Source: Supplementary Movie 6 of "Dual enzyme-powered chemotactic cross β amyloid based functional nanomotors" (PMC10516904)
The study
The authors assemble a short peptide, Ac-KLVFFAL (Ac-KL), from the core of the Alzheimer's Aβ(1-42) sequence, into nanotubes, attach enzymes to their surface and follow them in fluid by time-lapse microscopy. The system is cell-free. The enzyme here is urease, which converts urea to ammonia and CO2.

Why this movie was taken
It is listed as a control study. The nanotubes were not sonicated, so they keep their original length (5-20 µm reported, about 32 nm in diameter); other movies use nanotubes shortened by probe sonication (180-560 nm). These long nanotubes carry urease and are in 50 mM urea. There is one greyscale panel with no fluorescent marker; it looks like transmitted light, possibly DIC, but the mode is not stated for this movie. No label identifies individual objects. There are 50 frames; frame interval and total time are not given, and no clock is printed. Scale bar 5 µm.

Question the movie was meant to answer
How do long, unsonicated urease-bound nanotubes behave over time in the presence of urea?

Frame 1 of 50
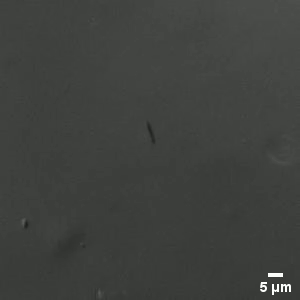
Ac-KL peptides stack through β-sheet hydrogen bonding into stiff hollow tubes, and here those tubes carry urease on their surface. Each urease hydrolyses urea to ammonia and CO2, which become largely ammonium and bicarbonate in water, so a working tube should surround itself with product, ions and a higher local pH. If that output is uneven along the tube, the gradients could in principle push or turn it. Heat alone also jostles it, and drag on a rod rises with length, so a tube several micrometres long should diffuse and especially rotate far more slowly than a sonicated fragment. The control asks whether catalysis can move a tube this long.

At the start, one slender, nearly straight rod about 7-8 µm long lies in focus near the centre of the field, within the reported unsonicated range and so probably a nanotube. It looks far wider than 32 nm; optical blur accounts for part of that, and bundling of several tubes is possible. A diffuse elongated shadow toward the lower left may be another tube or bundle out of focus, while the compact particles nearby cannot be identified. A single frame shows neither motion nor urease activity, so this is the reference position and orientation.

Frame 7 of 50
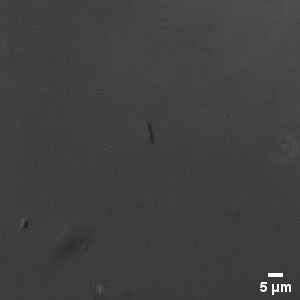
The nanotube turns and shifts in depth but does not travel: its midpoint stays within a fraction of a micrometre, while its long axis swings by roughly 10°. It remains straight, as expected of a stiff β-sheet tube or bundle. Through the middle of the interval it turns faint, with one end pale and the other dark, then regains even dark contrast. That probably means it tilted or moved slightly out of the focal plane and came back, so the fading and small length change need not mean disassembly.

The swing is not one steady turn, since the tube passes its furthest angle just before the end and turns slightly back. Thermal rocking, perhaps near a surface, would explain this without urease thrust. Catalysis may still be running: opposing forces along an evenly coated tube could cancel, or be too weak against its drag. The compact particle far from it barely moves, arguing against strong bulk flow.

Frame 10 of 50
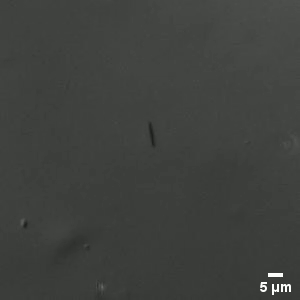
The nanotube keeps rocking in place instead of travelling. It swings about 5° one way by frame 8, then returns almost to its starting angle by frames 9-10, while its midpoint shifts only about half a micrometre. A reversal this quick is what random thermal torque on a stiff rod would give, and it shows no sign of sustained turning or thrust from urease.

The tube's apparent length rises from about 7 to 8 µm, mostly at one end, and it looks darker. The tube probably levelled into the focal plane; peptide addition is unlikely to lengthen it and shift its contrast together over so few frames. The opposite end moves less, so weak contact with a surface there is possible, though a few frames cannot show it.

The out-of-focus particle far to one side shifts by roughly a micrometre while the compact particle stays nearly still. This unequal motion again argues against flow carrying everything together, but it cannot tell us whether urease is active.

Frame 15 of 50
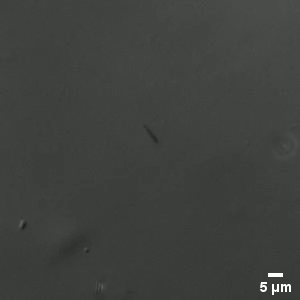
The nanotube makes its largest turn so far, yet still goes nowhere. It holds its angle through frame 12, swings about 30° during frames 13-14, then stops, while its midpoint returns to within about half a micrometre of where it was. Its two ends move by similar distances in opposite directions, so it pivots about its middle, which weakens my earlier suggestion that one end was touching a surface.

A burst followed by a pause looks more like random thermal torque than steady urease-driven rotation. A brief uneven catalytic push cannot be excluded without a urea-free comparison and the frame interval.

The tube also fades, tapers at one end and looks slightly shorter, so it probably tilted as it turned; if this is DIC, the new orientation alone could lower contrast. Neighbouring particles shift by unequal amounts of up to about 1-2 µm, again giving no sign of flow carrying everything together.

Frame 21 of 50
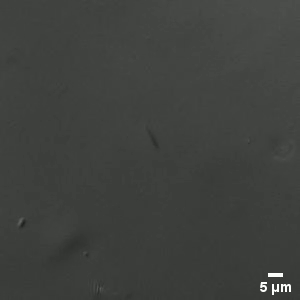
The nanotube rocks through depth and begins to slide along its own axis, but it still does not travel steadily. Around frame 18 it almost disappears, leaving only a faint 4-5 µm portion near its lower end, and by frame 19 it is back as a dark, straight rod. Disassembly and regrowth that fast are implausible, so it probably tilted, with its upper end leaving the focal plane, then levelled. This supports the earlier view that its fading reflects orientation or depth.

After reappearing, it turns about 8-10° and ends near 8 µm long. Its midpoint has moved about 1.7 µm from frame 15, almost all of it lengthwise and about 1 µm of it in the last step. A rod meets least drag end-on, so thermal motion favours this direction, but a push from one end would act the same way. Two separate particles move about 1.4 µm in a broadly similar direction, while the compact particle does not, so my earlier dismissal of flow was too firm: weak local drift could contribute, with that particle perhaps stuck or at another depth. Drift plus thermal motion explains this without urease thrust, although catalysis itself remains unseen.

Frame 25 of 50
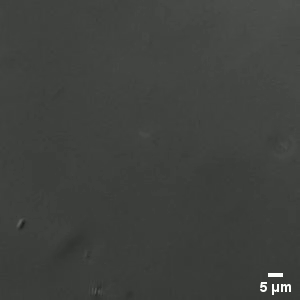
The nanotube turns progressively, then tips out of the focal plane, still without travelling far across the field. Through frame 24 its axis swings about 20° in one sense while its midpoint stays within about 1 µm. Three small turns in the same direction can occur by chance in thermal rotation, so they are not good evidence of a urease-driven torque.

The tube also appears to shorten to about 5 µm at frame 23 and recover to nearly 7 µm at frame 24, which fits rocking through depth rather than loss and regrowth of peptide. At frame 25 it is nearly invisible: a faint, pale patch about 4 µm long remains where its upper end lay, with a barely detectable dark trace near its lower end. The two ends showed the same opposite contrast in frames 2-5, so the tube has probably tilted across the focal plane, with one end on each side of focus, and is still there.

A small distant particle fades too, so a slight focus change may contribute, although the compact particle stays sharp. Neither vertical thrust nor catalytic activity can be read from this disappearance.

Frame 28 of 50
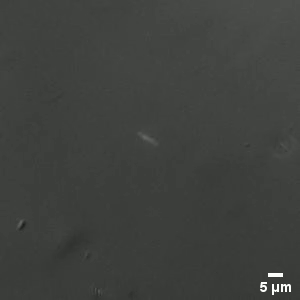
The nanotube tips back towards the focal plane and then almost rests, so its disappearance was a change of tilt or depth, not loss of the peptide assembly. By frame 26 a straight rod about 8 µm long lies across the place where only traces remained, turned about 13° beyond its frame 24 angle. Its matching length and position make it probably the same tube, still intact. Through frame 28 its angle stays within a few degrees and its midpoint within about 1 µm, with no sustained run or turn that would suggest urease-driven thrust.

The tube is now pale instead of dark. It probably lies on the other side of focus, although, if this is DIC, its new angle to the contrast axis could add to the change. In frames 2-5 the pale and dark parts of the tube lay side by side, about 1 µm apart, so positions should not be compared closely across such a reversal. A small distant particle also fades in and out while the compact one stays sharp, consistent with objects wandering in depth. A fast reorientation followed by a pause fits thermal motion, although catalysis remains unmeasured.

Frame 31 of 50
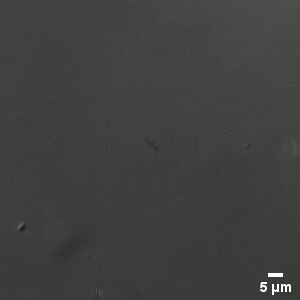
The nanotube pauses, then tips through depth again, still without a sustained run. It barely changes through frame 29. At frame 30 only about 5 µm remains visible, pale and faint near its upper end, and by frame 31 a thin dark rod of about 6 µm lies toward its lower end, turned back by roughly 10° towards its earlier, more upright angle. One end probably left focus and then the other did, so neither the shortening nor the apparent midpoint jump of 3-4 µm between those frames need mean peptide loss or a urease-driven dash. The offset of about 1 µm between the tube's pale and dark images would add to the jump; some real displacement is still possible.

The switch from pale to dark comes with only a small in-plane turn, so crossing the focal plane is the likelier cause, although orientation could still matter if this is DIC.

The compact particle moves by just under 1 µm and looks reoriented, which weakens my suggestion that it is stuck. Random thermal tilting with slight drift remains sufficient, and catalysis is still unmeasured.

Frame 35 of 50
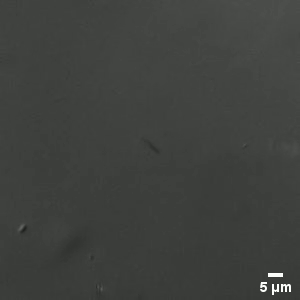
The nanotube comes back into view along its whole length and otherwise almost stays put. Only about 5-6 µm is visible through frame 33, then a dark, straight rod of nearly 8 µm returns by frame 35. Its midpoint ends within about half a micrometre of where it began, and its axis wobbles by 5-10° before returning to nearly the same angle. The tube probably levelled into the focal plane; regrowth would have to restore its earlier length by coincidence.

The recovered length extends beyond both ends of the frame 31 rod, so that rod was probably the tube's middle rather than its lower part, and some of the apparent jump before frame 31 may have been real displacement.

Neighbouring particles move about 0.5-1.5 µm in differing directions, more like independent thermal motion than shared flow. The tube's smaller net shift fits its greater drag, with no sign of sustained urease-driven thrust, although catalysis remains unmeasured.

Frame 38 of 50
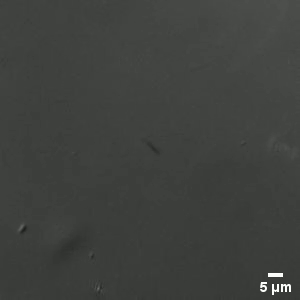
The nanotube rocks gently about its middle and ends almost where it began, so there is still no sustained run or turn. Its axis swings roughly 5-8° one way by frame 36, then returns over frames 37-38 to nearly the frame 35 angle, while its midpoint stays within about half a micrometre. A small tilt that reverses itself is what random thermal torque on a long, stiff rod would give; a persistent urease-driven torque should have kept turning it.

The tube stays dark and straight throughout, with its upper end a little fainter at the close, so it probably remains near level and intact.

Smaller objects nearby are livelier: one shifts by about 1 µm, another briefly looks elongated as if it had turned, and a faint speck comes into view by frame 37, probably from another depth. That fits lower drag on small bodies, although their identity and any urease on them are unknown. The compact particle barely moves, so shared flow is weak at most.

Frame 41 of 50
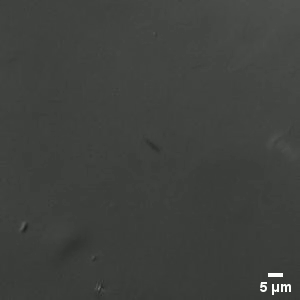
The nanotube has nearly paused, still jostled but not driven anywhere. Its midpoint moves only about half a micrometre, its axis stays within about 5° of the frame 38 angle, and it remains a dark, straight rod of about 7-8 µm. Its fainter upper end probably still dips slightly out of focus. Such a quiet spell is normal for thermal diffusion of a long rod, whose high drag keeps most steps small, and it gives no sign of urease thrust accumulating into a run.

Smaller bodies remain more changeable. The compact particle shifts by about 0.7 µm and looks more upright by frame 40, so it is probably free to turn. Two specks fade from view while another appears elsewhere by frame 41, as expected if they wander in depth.

Several objects, including the nanotube, share a slight sideways shift in the same direction. Weak drift could therefore account for part of the tube's small displacement. Urease activity itself remains unmeasured.

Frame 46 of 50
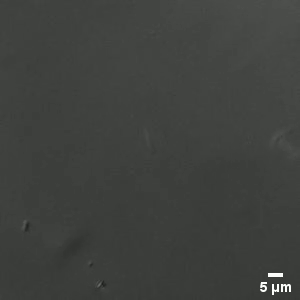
The nanotube tips through the focal plane while turning about 40°, its largest turn so far. It holds its angle through frame 42, then only about 6 µm stays visible at frame 43, already turned by nearly 10°. At frames 44-45 its upper part is pale while its lower part is still dark. A straight tube has one orientation, so this supports depth as the main cause of the contrast reversal. The two parts give different angles there, so how the turn divides between steps is uncertain.

By frame 46 a pale segment of about 6-7 µm remains. Its apparent midpoint has moved about 2.5 µm, but the upper end is within about 1.5 µm of its frame 44 position, so the shift probably mixes pivoting, some displacement, loss of the lower end from focus and the offset between the tube's pale and dark images.

A small particle moves about 2 µm in a clearly different direction, arguing against shared flow. Pause-then-turn behaviour still fits thermal rotation; a brief urease push cannot be excluded.

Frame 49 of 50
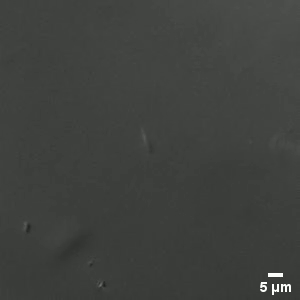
The nanotube settles after its large turn and is still not driven anywhere. Its pale image stays within about 1 µm and its axis within about 3° through frame 49. The 40° turn therefore did not continue as steady rotation, which favours thermal torque over persistent urease thrust, although without a urea-free comparison a brief push remains possible.

By frame 49 about 8-9 µm is visible, pale along the upper part but dark at the lower tip. The tube is probably tilted across the focal plane, with its lower end back in view. The dark tip lies parallel to the pale part but 1-2 µm to one side, so a line joining them would suggest a swing that neither part shows. The recovered length supports the earlier view that the shorter frame 46 segment reflected depth, not peptide loss.

The blurred elongated body toward the lower left looks at most slightly crisper and keeps its place and angle, so it gives no evidence of a second tube moving. The compact particle moves only about half a micrometre. Across the movie, the tube wanders and reorients without a sustained run, but whether its urease is active remains unmeasured.

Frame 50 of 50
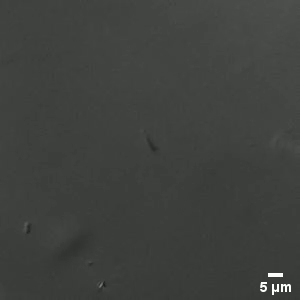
The nanotube makes one more tilt and turn at the end, without setting off anywhere. Its visible axis swings roughly 20° in this single step. The lower end moves a little over 1 µm and the upper end less, so its midpoint shifts by well under 1 µm. Most of the tube changes from pale to dark, leaving a faint pale spot at the upper end, so it probably rocked back across the focal plane. Because its pale and dark images are offset, some of the apparent swing may be optical. The lower tip looks slightly hooked, which could be blur, a bend or something attached; one frame cannot tell.

The compact particles barely move, so shared flow does not explain the swing. The blurred body at lower left hardly changes.

Over the whole movie, the long tube mostly rocks, pauses and wanders near the centre, as expected of thermal motion against high drag. Urease may still be working, but any thrust produces no sustained run; without a urea-free comparison, a small catalytic contribution cannot be ruled out.

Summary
Ac-KL peptides stack through β-sheets into stiff tubes carrying urease, which turns urea into ammonia and CO2. Uneven product gradients could in principle push a tube, while thermal collisions jostle it and drag on its length resists motion. In this movie one rod about 7-8 µm long, probably a nanotube or bundle, rocks and wanders. It pivots about 30° at frames 13-14, nearly vanishes at frame 18, turns about 30° more over frames 21-26 while leaving only traces at frame 25, and returns each time at similar length. It pauses through frames 26-29, tips through depth at frames 30-35 and stays quiet through frame 42. It turns about 40° by frame 46, and once more at frame 50. Fading and contrast reversal probably reflect tilt and depth: several frames show one end pale and the other dark. Those pale and dark images lie 1-2 µm apart side by side, so jumps at each reversal are partly optical. Its midpoint ends 3-4 µm from its start, without any sustained run. No clock is given, so frame numbers are the only times.

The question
In 50 mM urea, this long tube reorients and drifts slightly but does not propel itself persistently. The movie answers the question partly. Frames 1 and 15 show a sizeable turn with almost no displacement; frames 31 and 41 show nearly the same position and angle ten frames apart; frame 50 shows the small net shift. Reversing swings at frames 7-10 and 35-38 argue against steady torque. Between clear neighbouring frames the tube turns about 6° and shifts about 0.4 µm, more along its axis than across it. That balance of turning and shifting is what thermal motion predicts for a free rod of this length, whatever the frame interval, but only 18 steps could be used, and most of the later large turn falls outside them. Thermal motion with weak drift is sufficient. However, only one tube is followed clearly, urease activity is not reported, and no matched urea-free or sonicated tube is shown here. A small catalytic increase in overall diffusion, or an effect of length itself, cannot be judged.

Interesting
1. The tube regains roughly its original length after each disappearance, suggesting that the assembly withstands the urea reaction conditions for this period. I am fairly confident about persistence, but not about local pH. A pH dye with amyloid staining, followed by electron microscopy, would test this.

2. Large turns at frames 13-14, 21-26 and 43-46 are separated by quieter spells. This could be ordinary thermal rotation, or brief uneven catalysis; I favour thermal, with moderate confidence. In the paper's urea-free Supplementary Movie 1, an unlabelled rod about 5 µm long also pivots by tens of degrees, shrinks to a bright spot as if end-on, and later looks elongated again, so such turns do not require urea. Three-dimensional tracking of many tubes with urea, without urea and with inhibited urease would compare their step distributions.

3. The blurred elongated body at lower left keeps nearly the same place and angle throughout, within about 1.5 µm, while a small particle beside it moves about 6 µm. It softens and sharpens slightly, partly in step with the tube's contrast, so small focus changes may add to the tube's own tilting. The body may be a larger bundle, surface-bound tubes or an optical feature. My confidence is low. Focal stacks, amyloid staining and moving the stage would distinguish these.

